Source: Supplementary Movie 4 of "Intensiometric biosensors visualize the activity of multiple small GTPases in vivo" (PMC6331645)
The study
The authors build single-colour sensors for Ras and Rho GTPases from dimerization-dependent fluorescent proteins, which become bright when the active GTPase binds its effector domain. They test the sensors in cultured cells, neurons and mouse brain, and test whether the red versions can be used together with blue-light optogenetic tools.

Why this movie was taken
It combines the red HRas sensor (R-HRas) with OptoFGFR1, a light-activated FGF receptor 1 module, in one MDA-MB-231 cell on fibronectin. Lyn-iRFP, a membrane marker, was co-expressed as a volume reference. Blue light was applied repeatedly to a small peripheral region, marked by a blue circle when shown; the methods give three pulses in 0.189 s at 1 min intervals. Single panel, live confocal imaging, one frame every 20 s for 38 min; clock in min:s. The pseudocolour represents Ras sensor signal; no colour bar is visible in the frames checked, but warm colours are presumably higher and blue lower. Whether it is a ratio to Lyn-iRFP is not stated. No scale bar is visible.

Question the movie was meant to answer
Does repeated local activation of FGFR1 signalling affect the distribution of Ras activity and the cell's shape or movement, and if so, how?

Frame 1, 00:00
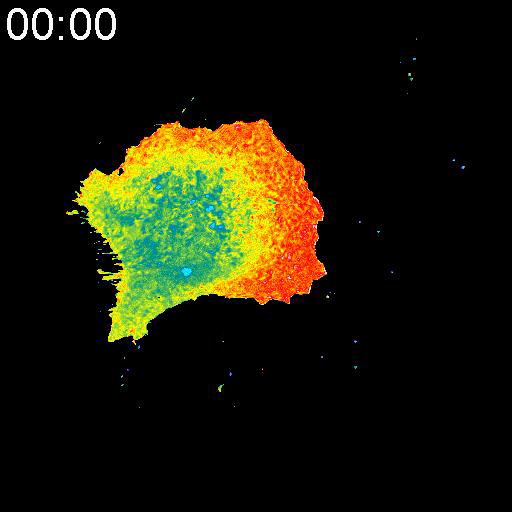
This migratory breast cancer cell carries a pathway that can be switched on locally. In OptoFGFR1, blue light clusters the receptor's signalling domains at the membrane so that they activate one another. From other work, active FGFR1 recruits adaptors and the exchange factor SOS, which loads Ras with GTP. Ras can then drive ERK and PI3K, and through PI3K and Rac the branched actin that pushes an edge outward. R-HRas brightens when active HRas binds its effector domain, so it reports that middle step. The experiment asks whether repeated activation at one small patch of edge can redraw the Ras pattern and redirect the cell.

The cell is already polarised before any stimulation is marked. Sensor signal is highest along the broad, scalloped margin, which looks like a lamella, and lower over the cell body and the opposite side. That opposite side bears thin strands, probably retraction fibres left on the fibronectin, and a tapered corner that resembles a tail. The smooth concave edge between tail and lamella suggests tension between adhesions. The likely front therefore has the higher Ras activity, although thickness or membrane folding could contribute if the signal is not normalised to Lyn-iRFP. One frame cannot show whether the cell is moving.

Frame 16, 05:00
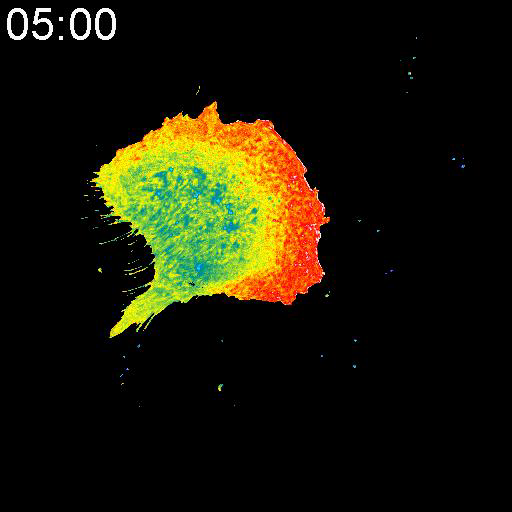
The cell is pulling in its rear while its high-Ras front largely holds its ground, and the first light has now been delivered. The spot is marked at 02:00, where the lamella meets the base of the tail, so only the first two minutes are a clear baseline. The rear edge was already moving inward then, and afterwards it retracts no faster, so this contraction was probably spontaneous and not set off by OptoFGFR1. The strands left outside the edge lengthen, which supports calling them retraction fibres, still held on fibronectin. The lower corner thins into a narrow tail whose tip scarcely moves, so its adhesions apparently hold against the pull. RhoA- and myosin II-driven contraction is the probable cause; neither is labelled.

The Ras gradient persists, with R-HRas signal highest along the broad margin. It strengthens slightly in the lobe near the light, but also along the rest of the margin, so no local Ras response stands out. That margin barely advances, and the clearest outgrowth is a small spike on the adjacent flank, away from the light, appearing after about three minutes. High Ras signal therefore marks polarity here without guaranteeing net protrusion, perhaps because actin assembly is balanced by retrograde flow.

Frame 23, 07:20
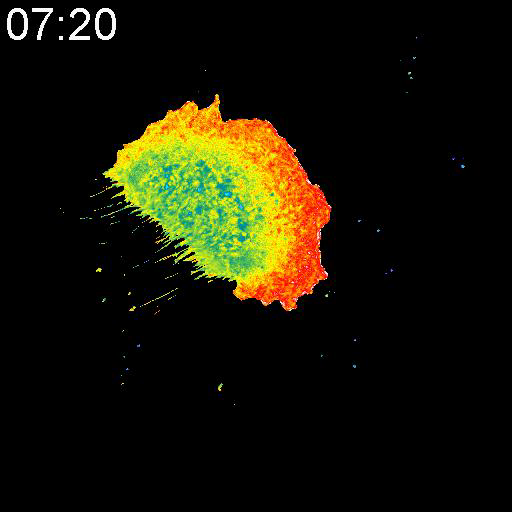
The cell has lost its tail: the adhesions that had held against rear tension gave way, and the tail recoiled into the body. The tip starts to shorten by 05:40, has collapsed to a thin strand by 06:00, and is absorbed by 06:40. A nearly straight rear edge remains, fringed with retraction fibres, one still leading to membrane left at an old anchor point. This abrupt release after slow thinning suggests myosin-driven tension finally exceeded adhesion strength, though adhesion disassembly may have helped.

The light is marked again at 06:00, at the same place on the lamella beside the failing tail. The tail let go more than three minutes after the first marked light, so a contribution from OptoFGFR1 cannot be ruled out. The rear was already retracting before any light, however, which makes a build-up of tension the simpler explanation. No distinct Ras hotspot has formed at the site; R-HRas was already high, leaving little contrast for a local rise. The lobe around the site has edged out only slightly and grown more scalloped, too little to separate an early FGFR1 response from normal edge activity.

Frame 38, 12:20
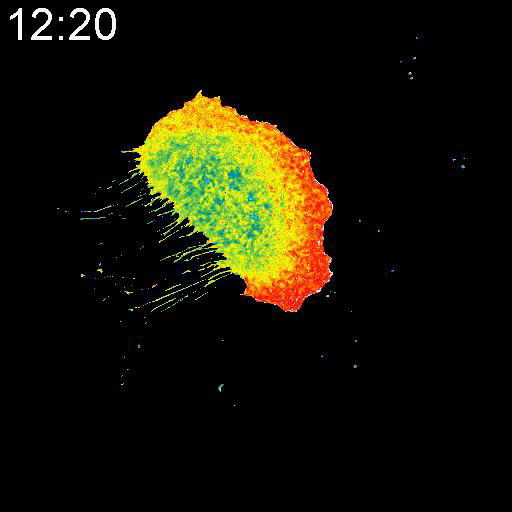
The cell is now moving mostly by bringing up its rear, with the front gaining far less ground. The rear edge keeps drawing in and pays out longer retraction fibres, but the remaining rear corner moves in steps. It slips inward by 08:00, holds for about three minutes, then releases and rounds off between 11:20 and 12:20. This stick-slip pattern supports the earlier idea of contractile tension working against individual adhesions, probably through myosin II. The low-Ras cell body shifts toward the lamella, while the front gains only slightly, most clearly at the shoulder far from the light.

The light site stays at the junction between the rear edge and the high-Ras lobe. R-HRas looks somewhat stronger and more uniform in that lobe, whose scalloped rim has smoothed and edged outward. This could be an early OptoFGFR1 response, with active Ras spreading from the site by membrane diffusion. But the rest of the front is similarly high, and the edge nearest the light withdrew slightly, so local steering is not yet demonstrated.

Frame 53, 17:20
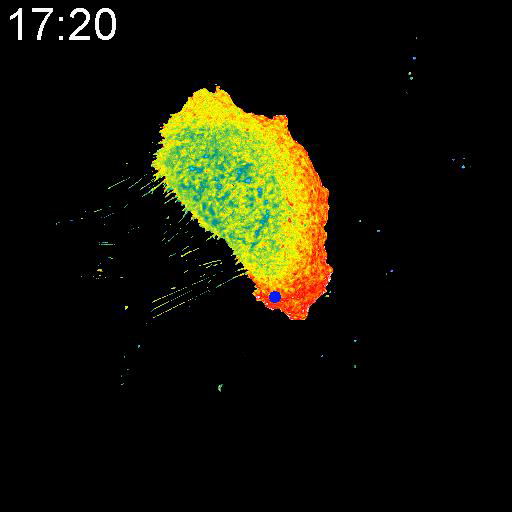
The cell's Ras pattern is becoming lopsided, with activity better sustained near the light than along the rest of the front. The light spot was moved at 13:20, about two spot-widths deeper into the high-Ras lobe. R-HRas then falls in the lamella around the end far from the light, and the high-signal band along the broad margin narrows, while the illuminated lobe stays high. Repeated OptoFGFR1 activation could be maintaining Ras-GTP locally while basal activation wanes elsewhere. Part of the fall arrives in one step as the light moves, when the cell also jumps as if recording had paused, but the decline then continues steadily. Uniform sensor bleaching would not easily spare one lobe, though thickness or spontaneous repolarisation could contribute.

Shape changes in the same direction, but weakly. The illuminated lobe's tip creeps outward and a small lip appears on its rear side by 16:40, while the middle of the broad margin slips back slightly. The far end also extends a little, and a concave edge develops between it and a growing spike, probably an adhesion holding under tension. The rear keeps retracting, leaving its fibres sparser. Local Ras maintenance is now more plausible, but directed movement is not yet established.

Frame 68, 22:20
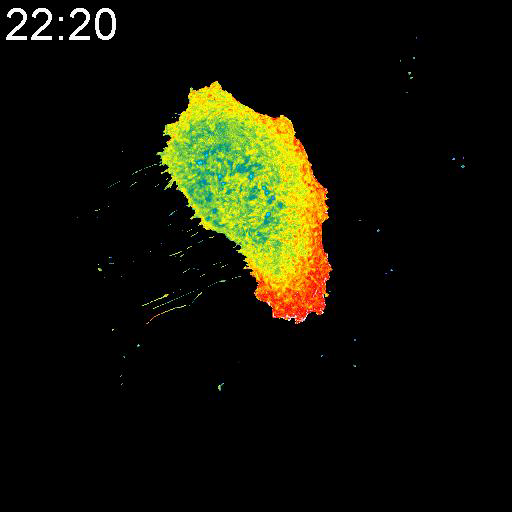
The cell is concentrating its Ras activity into the illuminated lobe, which is now reshaping its edge. R-HRas stays high there and is strongest at the outermost rim, while the high-signal band along the old broad margin thins further and the far end loses most of its remaining high signal. Sustained local contrast fits OptoFGFR1 repeatedly reloading Ras near the light while GTPase-activating proteins switch it off elsewhere, limiting its spread.

The lobe broadens more than it advances. Its single pointed tip persists to about 19:00, then the edge fills in on both sides, leaving a blunt, toothed front by 22:20, including beside the light. Ras-driven PI3K and Rac could be feeding branched actin there, though neither is labelled. Meanwhile the middle of the old front flattens or dips slightly, and the rear-side neck draws inward as its fibres break up. The far end still extends a little despite lower Ras, so protrusion is not exclusive to the lobe, and spontaneous repolarisation remains possible.

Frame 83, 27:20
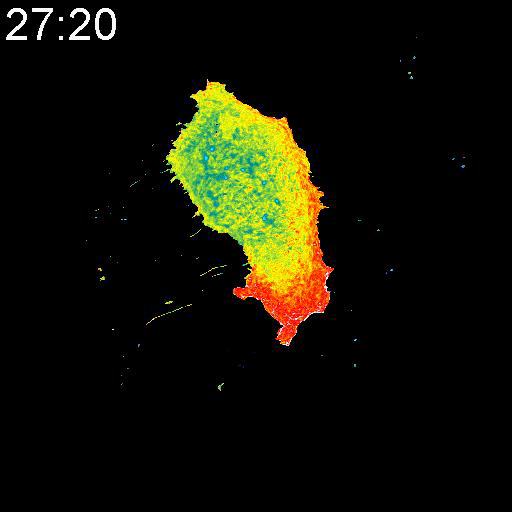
The illuminated lobe has switched from filling in its edge to sending out distinct protrusions, the clearest link so far between local Ras activity and shape. R-HRas rises further and becomes more uniform through the lobe. A spike on the rear-side edge, close to the marked light, is visible by 24:40 and widens into a blunt arm. The tip probes first with hair-like spikes, one lost after 23:20 and another at 25:00, which resemble filopodia. A lasting protrusion stands there by 25:20 and lengthens over the next minute or so behind a swollen end. The side arm is especially telling because it pushes out over ground this flank had been giving up, so retraction has locally reversed.

Repeated OptoFGFR1 activation probably drives this through Ras, PI3K and Rac-dependent actin. Concave edges between the arms suggest that their tips adhere while the membrane between them is under tension. Elsewhere, the rear and neck draw inward, the old front slips back slightly, and the lower-Ras far end narrows without clear advance. Reorientation toward the lobe is now plausible, but the cell body has not clearly followed, and one cell cannot exclude spontaneous repolarisation.

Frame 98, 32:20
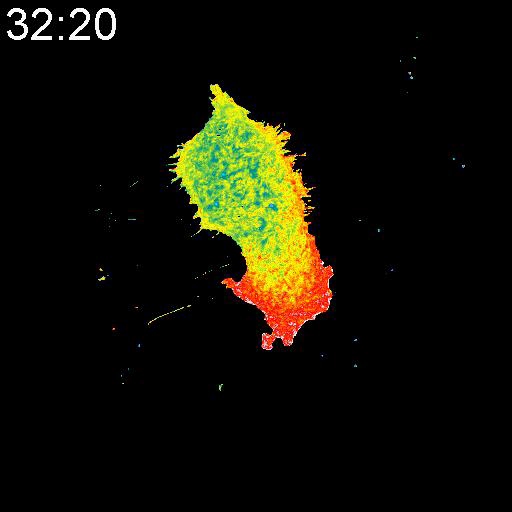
The cell is turning its polarity axis toward the illuminated lobe, now mainly by dismantling its old front. R-HRas signal falls along the former leading margin, which draws inward and by 29:00 carries a fringe of thin processes that look like retraction fibres, as the original rear did. Much of this shows up in one step between 28:40 and 29:00, when the cell jumps as if recording had paused, so it may have taken longer than the clock suggests; the margin keeps withdrawing afterwards. Loss of Ras-driven actin assembly there could let myosin-based contraction win, although membrane tension or competition from the lobe for actin regulators could do the same. The far end tapers into a narrow, tail-like point.

The light spot is also moved at 29:00, toward the base of the tip protrusion, so it follows an outgrowth that had already formed. The lobe keeps its high R-HRas signal and behaves as an exploratory front. Its side arm partly merges into the edge by 29:00, then extends again as a sharper point. The tip blunts, then forks from about 30:40 into two prongs. Net advance is small, so these protrusions turn over rather than carry the cell forward. Ras activity and shape now agree on a new front-to-tail axis, but travel along it is not yet clear.

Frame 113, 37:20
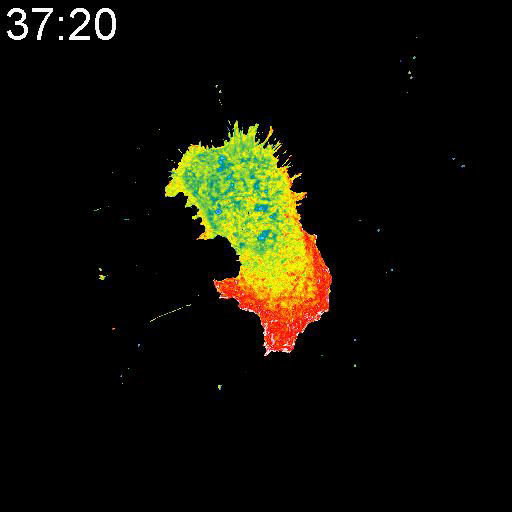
The cell has released its new tail, so its far end now retracts toward the illuminated lobe. The tapered point thins by 33:20, is a strand by 34:00 and has broken into membrane remnants by 35:40. The body edge draws in most during the first two minutes, then more slowly, leaving retraction fibres. As with the first tail, contractile tension probably overcame the remaining adhesions, but this release lies along the new axis.

The lobe consolidates: its two prongs fill in to form one blunt tip by 34:40, and the side arm broadens and extends slightly. From about 35:40, high R-HRas signal reaches farther back along the adjoining flank, which bulges modestly. Tip advance remains small, so the cell shortens and moves mainly by rear retraction. A low-Ras lip also grows on the old rear flank, so protrusion is not exclusive to high Ras. The sequence supports OptoFGFR1-guided repolarisation, but one cell cannot prove it.

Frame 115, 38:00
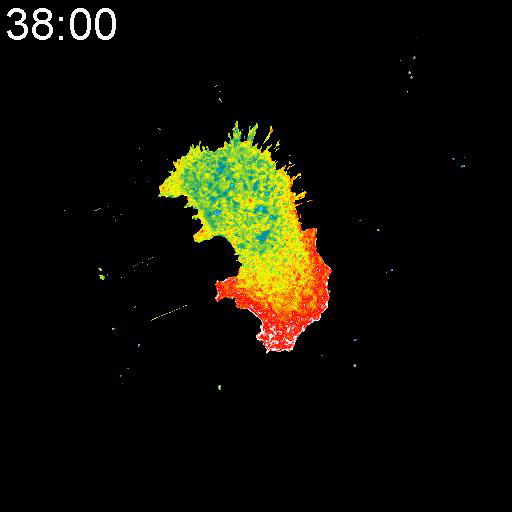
The cell ends the movie still polarised along its new axis, with the far end drawing in while the illuminated lobe mostly holds its ground. At that rear, the body edge slips back between its retraction fibres, leaving them longer and more isolated, as expected if contraction continues against residual fibronectin anchors. R-HRas in the lobe's tip recovers from a short dip to about the level it had a minute or two earlier, so this is a fluctuation, not a new rise in Ras activity. The tip widens on one side without clearly advancing, and the side arm becomes blunter rather than longer. The high-Ras bulge on the old front flank forms a small squared shelf.

The low-Ras lip on the original rear also extends, and a neighbouring spike broadens, so other routes to protrusion probably remain active there. Over 38 minutes, Ras activity concentrated around repeated OptoFGFR1 stimulation, and the cell rebuilt its front-to-rear axis accordingly, moving more by rear retraction than by frontal advance. This supports local FGFR1-Ras signalling as a polarity cue, but with only two unstimulated minutes and no Ras inhibition, cause remains inferred.

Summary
In this cell, light-clustered OptoFGFR1 should load Ras with GTP, and R-HRas reports active HRas. From other work, Ras can promote actin protrusion through PI3K and Rac, while myosin II contraction retracts the rear; none of these was labelled. At 00:00 the cell was already polarised, with high sensor signal along a broad lamella opposite a retracting rear. Light was first marked at 02:00, beside the tail base, without speeding the retraction; the tail began shortening by 05:40 and was absorbed by 06:40. The spot was moved deeper into the high-Ras lobe at 13:20 and toward its tip at 29:00. Ras signal stayed high in this lobe while declining along the rest of the old front from about 13:20, clearly so by 22:20. The lobe broadened, then extended a side arm (24:40) and a tip protrusion (25:20). From about 29:00 the former front drew inward, leaving probable retraction fibres. The far end became a second tail, which broke by 35:40. By 38:00 a high-Ras lobe opposed a low-Ras, retracting end, and the axis of the Ras gradient had turned by roughly 85 degrees. The cell had moved more by rear retraction than frontal advance.

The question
Partly. Repeated local stimulation was followed by Ras activity concentrating in the illuminated lobe, protrusions growing there and the cell's axis turning toward it. Comparing 07:20 with 22:20 shows the Ras redistribution; 32:20 and 38:00 show the new protrusions and opposing retraction. The side arm is the strongest spatial evidence, because it grew near the light on a flank that had been retracting. Causation remains inferred. The site already had high Ras signal, the rear was already retracting, and clear protrusions came about 23 minutes after light was first marked, or 11 after it was moved into the lobe. The spot was later moved toward a protrusion that already existed. The baseline is only two minutes, and the cell jumps at both moves, probably pauses in recording. In the same study's Movie 3, a randomly migrating MDA-MB-231 cell also gathered R-HRas signal into one lobe within about 15 minutes, so spontaneous repolarisation is a real alternative. MDA-MB-231 cells also carry active KRAS G13D [PMC10989073], which could favour high basal protrusive signalling. Normalisation to Lyn-iRFP is not stated, though Movie 3, which looks similar, is described as ratio images.

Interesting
First, Ras signal fell along the old front as it persisted or rose in the lobe. The two regions may compete for limited activators, or the lobe may send an inhibitory signal. The pattern is clear, but the mechanism is a guess. With another light tool, sensor-reported HRas activity was still raised 20 minutes after light ended [PMC7949103], so slow build-up from repeated pulses is plausible. Stimulating a low-Ras edge, with dark and light-only controls and Lyn-iRFP ratios, would test it.

Second, the former front retracted and left fibres, and the second tail released along the new axis. Ras loss may let contraction dominate; I am moderately confident of the association, not the cause. Imaging myosin II and paxillin while inhibiting ROCK or MEK would help separate contraction from adhesion loss.

Third, low-Ras projections grew on the old rear by 38:00. They could reflect Ras-independent Rac activity, or edge left behind between adhesions, though outward extension of one lip favours protrusion. In Movie 3 the Rac1 sensor concentrated in the same lobe as Ras, so Rac acting without Ras would be a departure from that pattern. Confidence is moderate. Imaging Rac activity and actin together with R-HRas would distinguish these.

